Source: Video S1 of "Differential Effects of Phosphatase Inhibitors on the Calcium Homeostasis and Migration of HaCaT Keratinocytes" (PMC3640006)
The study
The authors scratch confluent layers of HaCaT cells, a human keratinocyte line, as a wound model. They measure intracellular calcium and cell migration with and without calyculin A or okadaic acid, inhibitors of protein phosphatases 1 and 2A.

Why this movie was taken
It is the untreated control for time-lapse films of inhibitor-treated cultures. Cells on a glass coverslip were scratched with a 10 µl pipette tip and filmed on an inverted microscope at 37°C in 5% CO2. It is a single greyscale transmitted-light view, with no fluorescent marker. One picture was taken per minute. The printed clock starts on 2011.01.17 at 12:53:46 and ends on 2011.01.19; the last time is hard to read, but with the frame counter the film spans about 47 h. The label reads "HaCaT üvegen karcolt" (HaCaT on glass, scratched). There is no scale bar; the matching figure panels give an original magnification of 40×, which may apply here.

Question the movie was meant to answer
What do untreated keratinocytes do at and around a scratch over time, and does the cell-free area change?

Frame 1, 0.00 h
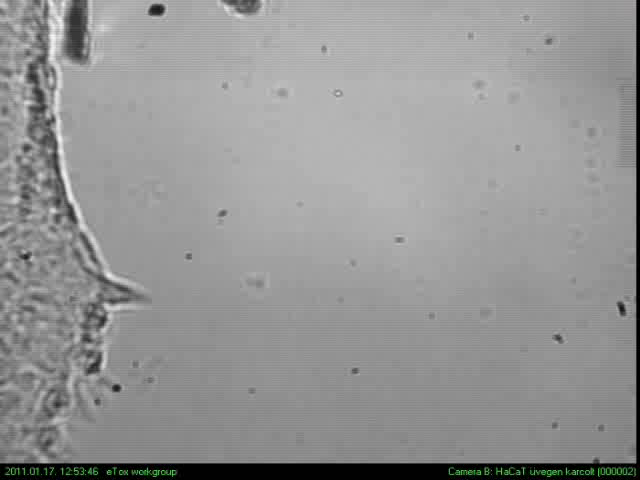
The system is a sheet of HaCaT keratinocytes, epidermal cells that grow bound to their neighbours by cadherin junctions and desmosomes and anchored to the glass by integrin adhesions. In such sheets, a scratch kills or tears cells and sends a brief calcium rise into survivors. Cells with a newly free side then typically polarise, push out actin-driven lamellipodia and, through their junctions, pull the rows behind them forward; division can add cells. Kinases and the phosphatases PP1 and PP2A together set the phosphorylation of myosin, adhesion and junction proteins. This untreated culture shows what the cells do with those phosphatases uninhibited, the baseline for calyculin A and okadaic acid.

At the start the sheet is wounded but has scarcely begun to advance. Its cells are packed so tightly that few boundaries can be resolved, and one margin faces bare glass with no opposing edge in view. Much of that margin is smooth and bright-rimmed, suggesting a thick edge, perhaps recoiled under tension or folded by the tip. The pointed tag is probably sheet pulled out by the scratch, and the dark, granular cells beside it may be damaged. Faint, fan-like extensions farther along could be early lamellae or torn remnants; only later movement will distinguish them.

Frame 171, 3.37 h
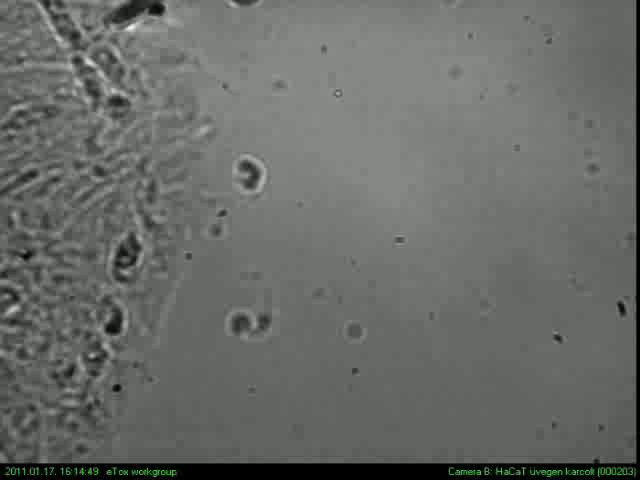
The wound-edge keratinocytes have begun to crawl as a sheet. Within the first half hour the smooth, bright rim gives way to a thin, ragged fringe and the torn tag disappears, so the thick margin has probably relaxed and respread on the glass. This makes the earlier fan-like extensions more likely to be early lamellae than torn remnants.

The broad lamellae then push outward, probably by Arp2/3-driven actin polymerisation on new integrin adhesions. The front gains most ground above the former tag, especially after about 2 h, and less farther below. Behind it, cells come to lie in streaks pointing obliquely toward the wound, suggesting tension passed through junctions to followers. The dark, granular cells move forward behind the lamellae, carried by or riding on the sheet.

The rod-like debris swings around as cells reach it, so the front probably exerts force. The rounded bodies now on the glass do not spread; they are probably detached or dying cells. No division is evident.

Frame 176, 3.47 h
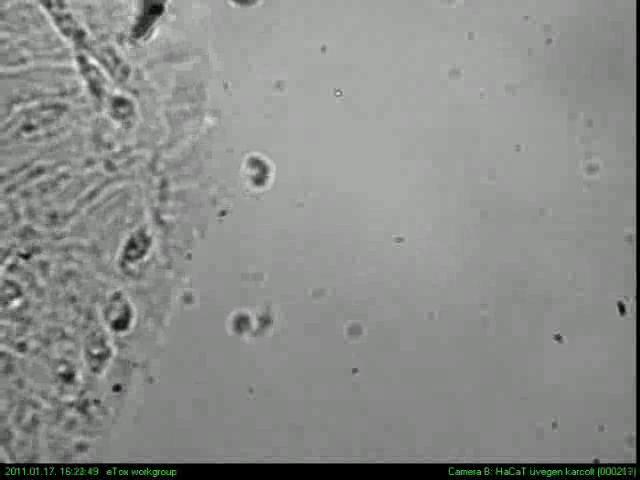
The keratinocytes keep crawling as a connected sheet. In nine minutes the wound-edge lamellae gain a small strip of glass, and the dark, granular bodies behind them shift forward by a similar small amount, while specks stuck to the glass stay put, so this is real cell movement and not stage drift. Front and followers moving together fits actin-driven protrusion at the edge coupled to contractile pulling through junctions, though neither is labelled here. The lower lamella now reaches a speck that lay just beyond its edge.

The rod swings steeply again beside the advancing cells, probably dragged by the sheet, which supports traction there. The rounded body ahead of the upper front rolls or drifts slightly away from it; an unseen thin lamella could be nudging it, but weak attachment and fluid motion would also do this. A smaller body jumps along the front and settles beside it, which suggests loose, passively carried material. No division is visible.

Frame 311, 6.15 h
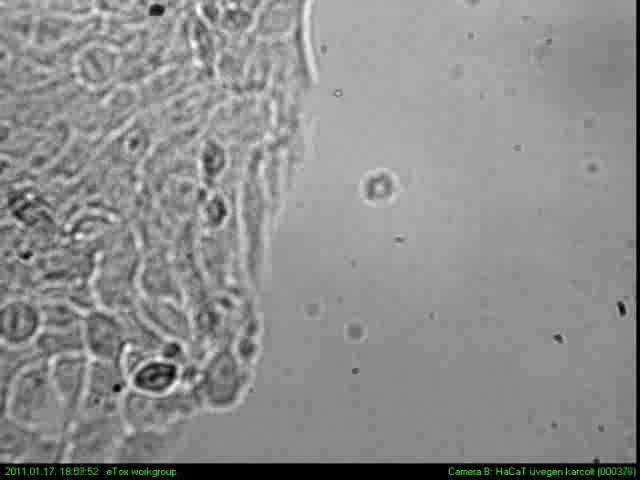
The keratinocyte sheet keeps covering glass, but the work shifts along its front. The upper margin gains ground until about 5.3 h, then slows as its thin lamella becomes a smooth, bright rim, probably a thicker edge where protrusion has weakened. The lower margin speeds up late and forms a blunt lobe, so the front straightens. The dark, granular bodies behind it move forward and also upward along the margin, where cells now lie stretched parallel to it. This suggests shear within the sheet, perhaps with contractile tension along the edge.

Behind the lobe, outlines of broad cells become clear, as expected if crowded cells flatten and spread into new space. The advancing edge also reaches the paired bodies on the glass and seems to carry or absorb them. Dark granular material near the lower edge gathers by about 4.3 h and is a bright-rimmed oval body by 4.6 h; it then travels with the sheet and may be a dying or rounded cell on top.

Two round cells with central bars could be in mitosis, but no separated daughters are visible.

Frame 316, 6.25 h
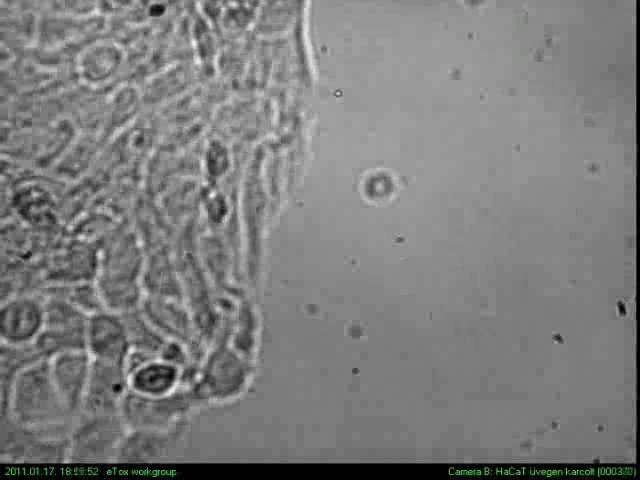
The keratinocyte sheet is close to a pause at its edge, while cells inside keep shifting. Over about six minutes the upper margin keeps its smooth, thick rim and gains no clear ground. The blunt lower lobe even draws in slightly along its underside, suggesting that contraction or weak adhesion briefly matches protrusion there; one short retraction does not mean migration has stopped. Farther back, a dark granular body edges toward the wound, so some interior movement continues without matching gain at the front.

The round cell near the lower rear still holds two parallel bars with a pale gap. They could be separating chromosome sets, but no furrow or daughters appear. The upper round cell has lost its distinct bars while staying round, perhaps because its chromosomes moved or tilted, or focus changed. Mitosis remains plausible in both, but division is unproven. The bright-rimmed oval body barely changes.

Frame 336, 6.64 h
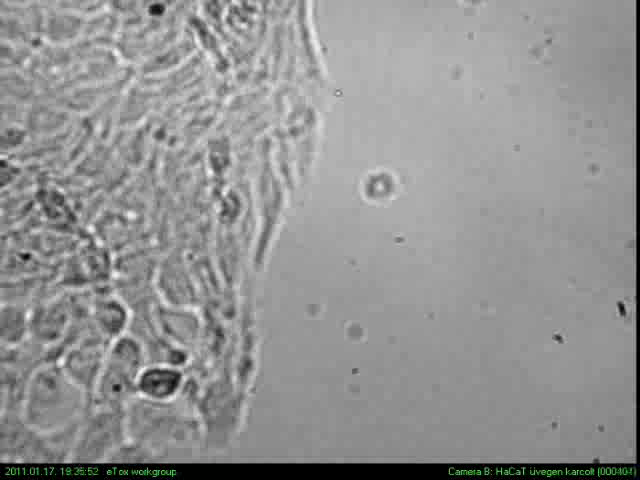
Keratinocytes inside the sheet are now dividing, several almost together, while the margin slowly resumes spreading. The lower-rear round cell keeps its paired bars until about 6.3 h, and by 6.45 h two round daughters lie side by side. The bars were therefore mitotic chromosomes; because they held for a quarter of an hour or more, they were probably a metaphase plate with its optical fringes more than sets already moving apart. An actomyosin ring probably pinched the cell between the daughters, which lose their sharp round outlines within about ten minutes, as expected when they flatten and readhere.

A dark, rounded cell nearer the oval body divides too: by 6.58 h two round profiles occupy its place, with a bright boundary between them, and both then soften. The upper round cell probably divided first. At about 6.35 h two smaller dark profiles lie on either side of a bright line, across the axis its bars predicted, and both fade into the sheet by about 6.6 h.

At the front, the lower lobe loses its blunt rim and extends mainly along the margin, so its earlier retraction was temporary. The upper edge and its elongated marginal cells gain only a little glass. New cells may help cover the area, but these divisions are too recent to explain that gain.

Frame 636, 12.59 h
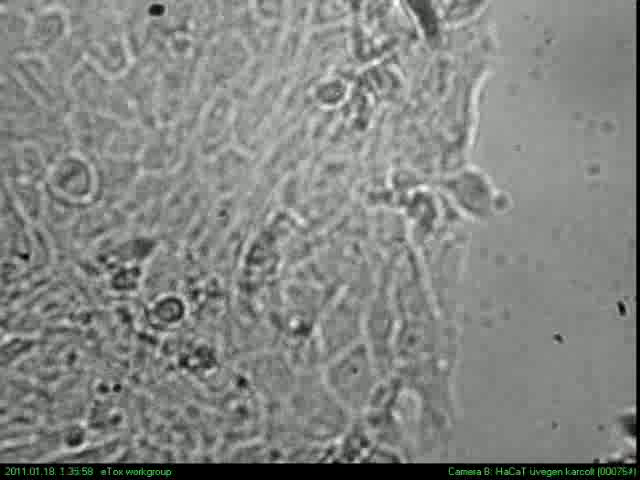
The keratinocyte sheet now advances as a whole, with interior cells travelling along with its edge and some of them dividing. The margin gains several cell widths of glass, and the lower front, which had lagged, gains the most, so the front straightens. Bare glass disappears about twice as fast after 9.6 h as before, along the whole front. The bright-rimmed oval body rides forward at nearly the pace of the nearby edge until it leaves the view after about 11 h. Its compact shape over more than six hours argues against mitosis and favours a dying or loosely attached cell.

A glass-bound speck once ahead of the front now lies within the sheet, so cells have crawled over it. Behind the margin, cells are broad and separately outlined, suggesting that spreading covers much of the new area while junctions hold. Two more cells well behind the front round up with a central bar and split into paired daughters, at about 7.8 and 8.8 h; both pairs flatten within about half an hour. Division therefore adds cells during closure, though its share is unknown.

The edge also meets loose material. The rounded body ahead of the front makes contact at about 7.9 h and then rides along the margin. A bulging edge cell reaches a smaller body at about 12.4 h and now presses against it. Granular bodies and rounded cells persist farther back, some probably dying.

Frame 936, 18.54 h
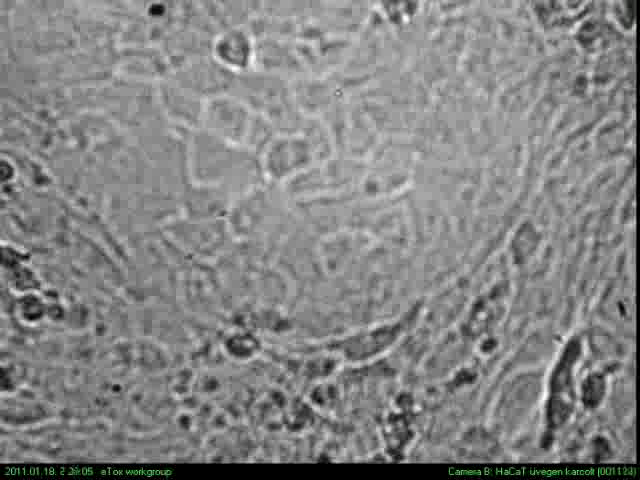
The keratinocytes close the wound within this view because a second sheet arrives from the opposite side. Its edge enters ahead of the lower front from about 12.7 h, the sheets begin to meet there by 14.6 h, and the free glass farther up is gone by 16.6 h. Small smooth patches in the seam, bare glass or very thin lamellae, disappear later. The specks stuck to the glass are now surrounded by cells.

The bulging edge cell stretches into a spindle, carrying the small body at its tip, then flattens into the margin, so it probably survives. Contact does not stop the tissue at once. Cells in the broad zone keep moving toward the seam at about the earlier pace until about 17.3 h, then slow, while elongated cells form a curved band around broad, flat ones. Persistent traction from behind, deflected by the opposing sheet, probably bends this flow; new cadherin junctions may transmit the load.

Cells also divide repeatedly behind the seam. Round cells, most with a visible bar, split into two profiles with a bright boundary at about 13.2, 14.4, 16.6 (two cells) and 17.0 h, and most daughters soften into the sheet afterwards. Division thus accompanies closure, adding cells as the tissue becomes confluent. Dark bodies gather near the seam, probably dying cells swept there, though some may be compressed living cells.

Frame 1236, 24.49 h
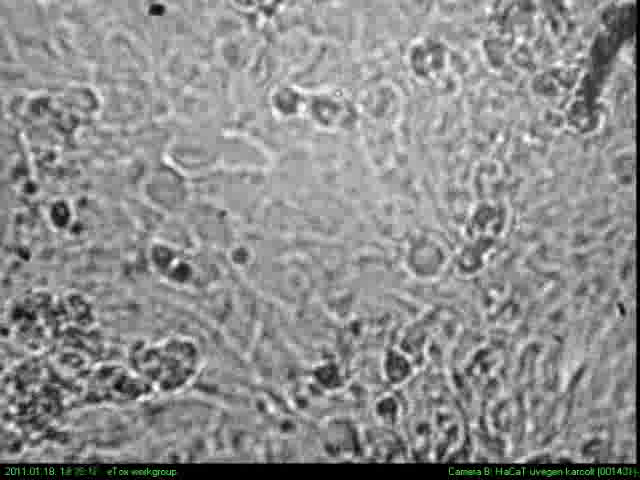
The keratinocytes keep the wound closed and are now remodelling a joined sheet: no bare glass reopens, while flow becomes slow and local. Cells in the broad, flat zone still drift toward the seam at first, then almost stop, while dark bodies at the seam mostly stay near it. The curved band of elongated cells breaks up, and a spindle cell in it retracts into a granular clump, probably because opposing cells now resist the push and tension is redistributed.

Two mitoses right of centre end differently. One cell rounds up by 19.6 h and holds a bar, probably its aligned chromosomes, until about 22.3 h, yet it never splits and is still round at the end. A neighbour just below rounds up at about 21.7 h, shows its own bar by 22.4 h, and divides at 22.7 h into two daughters that flatten within about ten minutes. The first cell is therefore probably delayed or arrested in mitosis, for reasons the film does not report.

Dying probably proceeds alongside. An oval cell lobes, blebs and shrinks over five hours into two dense pieces, as in apoptosis. Another dark rounded cell gains a granular partner beside it by about 19.4 h; neither respreads, unlike dividing daughters. Granular clumps also build up from the flanks, perhaps dead or multilayered cells carried in by crowding.

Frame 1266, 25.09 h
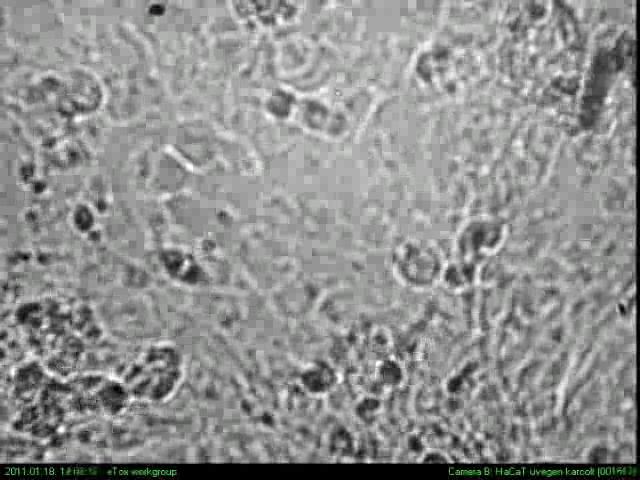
The joined keratinocyte sheet stays closed, but it is still under uneven tension, with local flows in opposite directions. Dense bodies on the left flank move toward the seam while the specks on the glass hold still, so living cells beneath are probably carrying them. In the lower granular clump the rounded front lobe instead draws back and becomes more compact, against that drift. This fits contraction within the clump or resistance from opposing cells, and argues against simple passive delivery of the whole mass.

The dense pair in the left flank stays compact and unspread, still more consistent with apoptosis than with two daughters. A small round body drifts up beside it, probably loose or weakly attached.

Right of centre, the cell that rounded up five hours ago still has not divided or respread, and it turns coarsely granular late on while the clump beside it condenses. A failing mitotic arrest or early death is possible, though focus also changes. Near the upper pair, another cell behaves differently: its round profile gives way at about 24.75 h to a narrow bright line with a dark profile on each side, as seen between daughters earlier, so it probably divides.

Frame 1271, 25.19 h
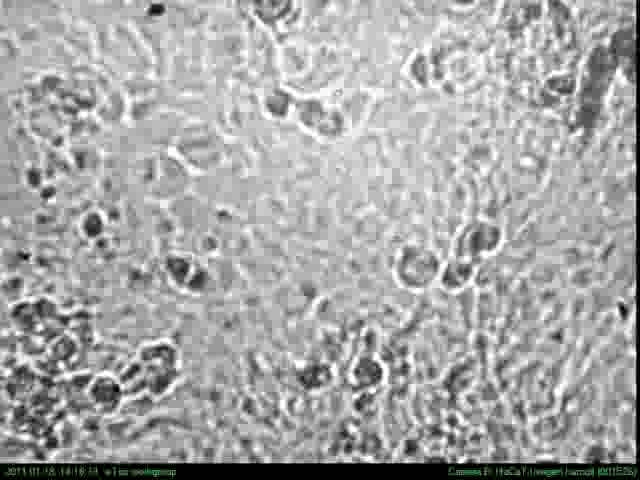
The joined keratinocyte sheet stays closed and keeps shearing locally, with the same opposed motions as before. On the left flank the dense pair, the single dense body above it and the small fragments farther back all slide toward the seam together, while the glass-bound specks hold still, so these bodies are probably still being carried by living cells. The dense pair remains compact and split by a bright cleft, as expected of an apoptotic remnant.

In the lower granular clump, the front lobe draws in slightly and the dark rounded body behind it also shifts away from the seam. Their shared retreat favours contraction or tension across the clump over a change in the lobe alone.

At the seam, one dark round body shifts toward its neighbour, mostly in the first two to three minutes; such a quick slip suggests weak attachment.

The round cell right of centre loses its coarse granularity, weakening the earlier suggestion of death, although focus also changes. No division is visible.

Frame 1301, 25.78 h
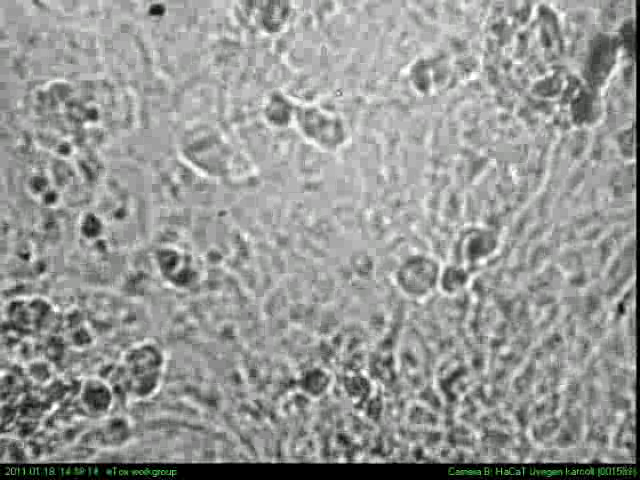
The closed keratinocyte sheet is still pulling on itself, and motion on its left flank is no longer uniform. The dense pair, which had been sliding toward the seam, backs away from it from about 25.2 to 25.5 h and then nearly stops, whereas the single dense body farther back keeps edging seamward until about 25.6 h before it too slips back. Reversal therefore does not sweep the flank all at once, which suggests small patches pulled separately. The pair still does not spread, consistent with an apoptotic remnant moved passively.

In the lower granular clump, most of the retreat comes after 25.4 h: the front lobe rounds up, its link to the dark round body shortens, and both move away from the seam. This strengthens the case for contraction, probably by actomyosin, though weakening adhesion would also let the lobe recoil.

Around the broad central zone, the upper pair and the round cell right of centre shift together along the seam while glass-bound specks stay put, suggesting a shared, junction-coupled flow. The bright line beside the upper pair fades by about 25.5 h, as expected when two daughters flatten, although focus also changes. A bright-edged cell in the central zone keeps a compact oval outline. No reopened glass is evident.

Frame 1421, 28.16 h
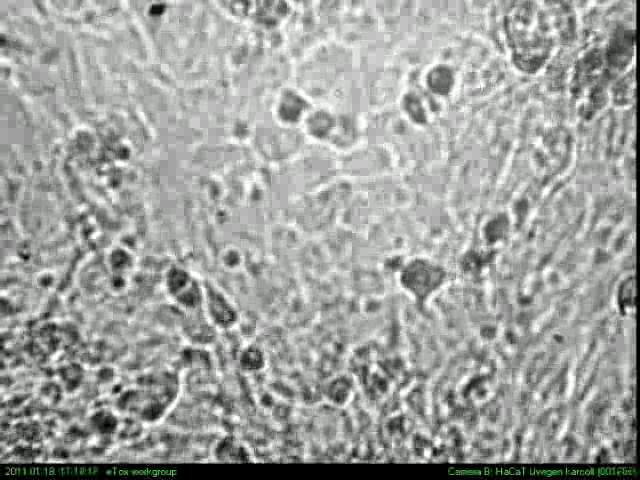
The closed sheet keeps flowing, and on the left flank the pair's reversal proves temporary: single dense bodies, the dense pair and the granular clump farther back all drift along and partly toward the seam while glass-bound specks stay fixed. Living cells are probably still carrying them. The pair neither separates nor spreads, as expected of an apoptotic remnant. The lower clump's front lobe loses its round outline by about 26.6 h and becomes a broad, smooth-edged crescent, so its contraction has probably relaxed.

The bright-edged oval cell beside the broad central zone probably divides: at about 26.0 h two dark profiles take its place, and both flatten into their neighbours by 27 h. Right of centre, the cell that had rounded up for mitosis stays round and undivided until about 27.5 h, some eight hours in all, then darkens and draws into an angular, tapered shape by 28.2 h. In drug-arrested cells, death and slippage out of mitosis compete as outcomes (PMC3006339); darkening and collapse favour death here, but it is unproven and no drug was added. Along the upper seam, a neighbouring body appears to move in and darken beside the cleft one, so the resulting doublet is not clear evidence of division.

Late on, narrow cells line up beside the dense pair, perhaps along a line of tension.

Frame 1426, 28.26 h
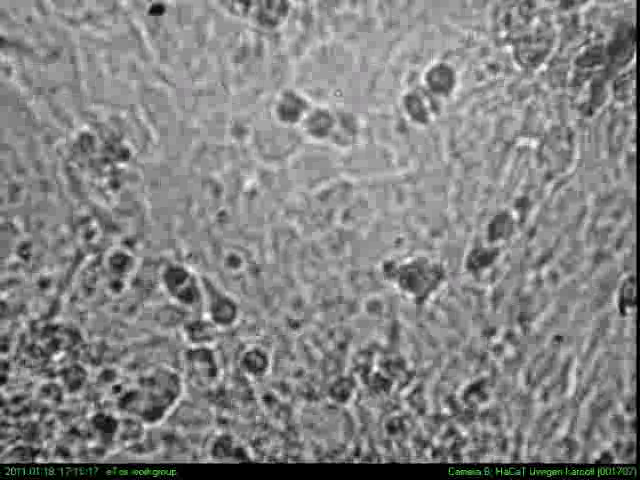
The joined keratinocyte sheet stays closed and barely flows in these six minutes: the upper pairs and the dense pair on the left flank stay almost in place beside the fixed specks. The focal plane seems to shift early on, so sudden changes in sharpness and granularity across the sheet are weak evidence of cell changes.

Shape changes are more informative. On the left flank, one narrow cell beside the dense pair gathers into a rounded body trailing a thin process, probably by actomyosin contraction or loss of adhesion at one end. This weakens the idea of a steady line of tension there.

Right of centre, the tapered cell's tail shortens and its interior looks coarse again. Recoil is possible, but because this texture has come and gone with focus before, it says little about death. The ragged clump beside it appears as a compact dark body within minutes, through condensation or refocusing. No division is evident.

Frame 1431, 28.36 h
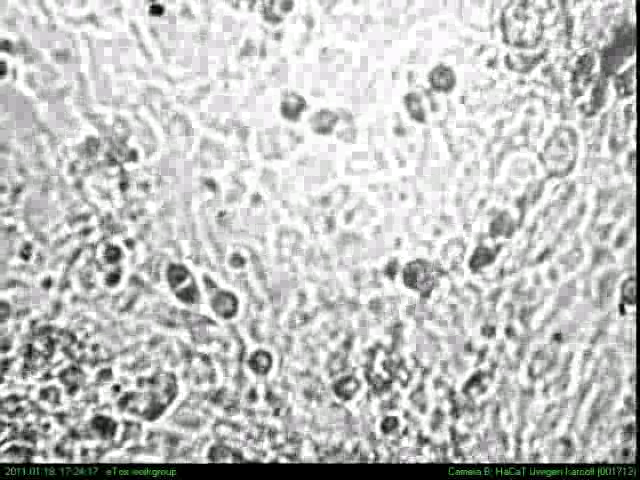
The joined sheet stays closed, and over these six minutes its cells make only small, local adjustments. The image brightens abruptly, so lost cell outlines and altered texture, including the fading bright edges in the broad central zone, cannot be read as cells flattening.

On the left flank, the rounded cell beside the dense pair keeps its shape while its trailing process shortens to a small, nearly separate remnant. This supports the earlier idea of retraction, probably by actomyosin pulling in a poorly anchored tail. Just below, two compact profiles lose definition and a slender, pointed cell outline appears; they may have respread, or this may be a contrast effect.

The dense body farther back and its smaller companion back away from the seam, while a round body below the pair shifts toward it and glass-bound specks hold still. Opposed local pulls therefore continue. The two bodies were already separate, so their doublet is not evidence of division. Right of centre, the tapered cell looks rounder, still without clear signs of death or mitosis.

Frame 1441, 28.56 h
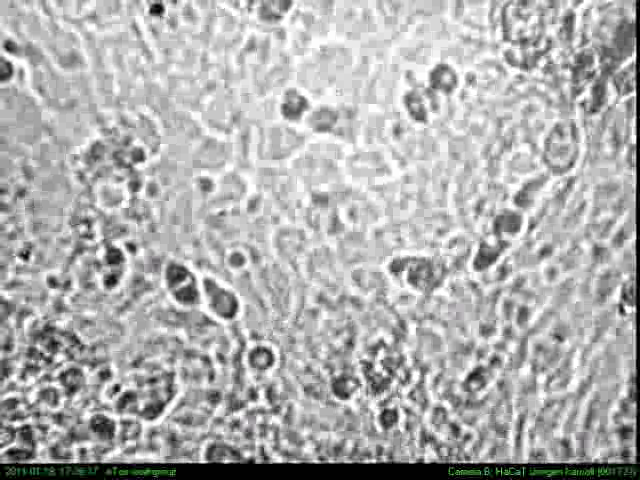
The joined sheet stays closed, and a few of its cells are still changing shape in place. On the left flank, the cell beside the dense pair stops rounding up: its process, which I had read as a nearly separate remnant, is now broadly continuous with the body, giving a pear-shaped cell. Cytoplasm probably flowed back into a tail that was still attached, so the retraction was at least partly reversible. The dense pair beside it remains compact and cleft.

Right of centre, the round cell and the small dark body next to it are distinct at first, but by about 28.5 h a dark bridge joins them into an angular profile. The cell may be extending toward or pressing against its neighbour; overlap is also possible, and fusion is unproven. The two bodies nearby shift slightly away from it together, suggesting shared local flow.

Cell outlines return in the broad central zone as the image darkens, confirming that their earlier loss was not flattening. The slender pointed outline fades, weakening the case for respreading. No division is evident.

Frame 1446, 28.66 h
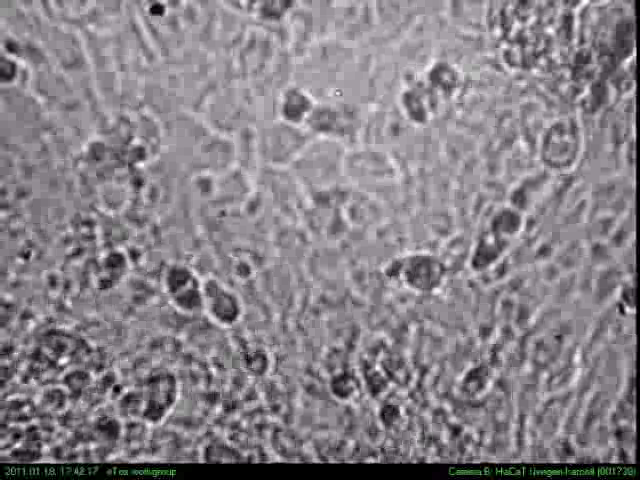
The joined sheet stays closed, and the main change is renewed rounding within it. In the lower left granular clump, the front lobe draws in from a broad crescent to a compact oval with a curved edge. Its earlier relaxation therefore looks reversible, probably through another bout of actomyosin contraction or a partial loss of adhesion. The image also darkens and the focus seems to differ, so I trust this change of outline more than the new internal detail.

Right of centre, the angular profile becomes a smooth, bright-rimmed oval with one pointed end, as if the cell had pulled itself in while still attached to the small dark body. The link persists, but contact, overlap and fusion still cannot be told apart.

On the left flank, the cleft dense pair and the pear-shaped cell slip a little way together past fixed specks, suggesting carriage on the same moving patch of sheet. A small round body nearby moves farther, which fits weak attachment. No division is evident.

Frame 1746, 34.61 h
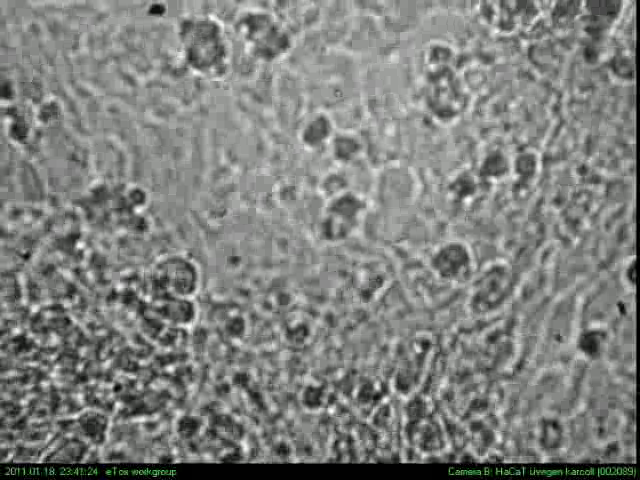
The joined keratinocyte sheet stays closed but becomes more crowded and uneven, with granular, rounded cells piling up on the lower left flank. This granular zone extends toward the broad central cells, suggesting continued inward flow and perhaps multilayering or accumulated dying cells. At its leading corner, the dense pair stays compact until about 30.5 h, while the pear-shaped cell beside it rounds up and fades from about 30 h. Within the next quarter hour a lobed body with a bright-rimmed dome stands where the pair was, and later it becomes a stack of separate profiles. The dome may be a dying remnant that swells as its membrane fails, or a neighbour pushed over it; individual identities are lost at this point.

In the central zone, a new rounded body stands out from about 28.7 h, soon becomes lobed and is still compact and irregular six hours later. This favours apoptosis over division.

Right of centre, the oval cell rounds up by 30.6 h and has lost its link to the small dark body, making fusion unlikely; it still does not divide or respread. Upper clumps drift downward while the nearby row moves upward past fixed specks, so opposed flows persist. No completed division can be followed.

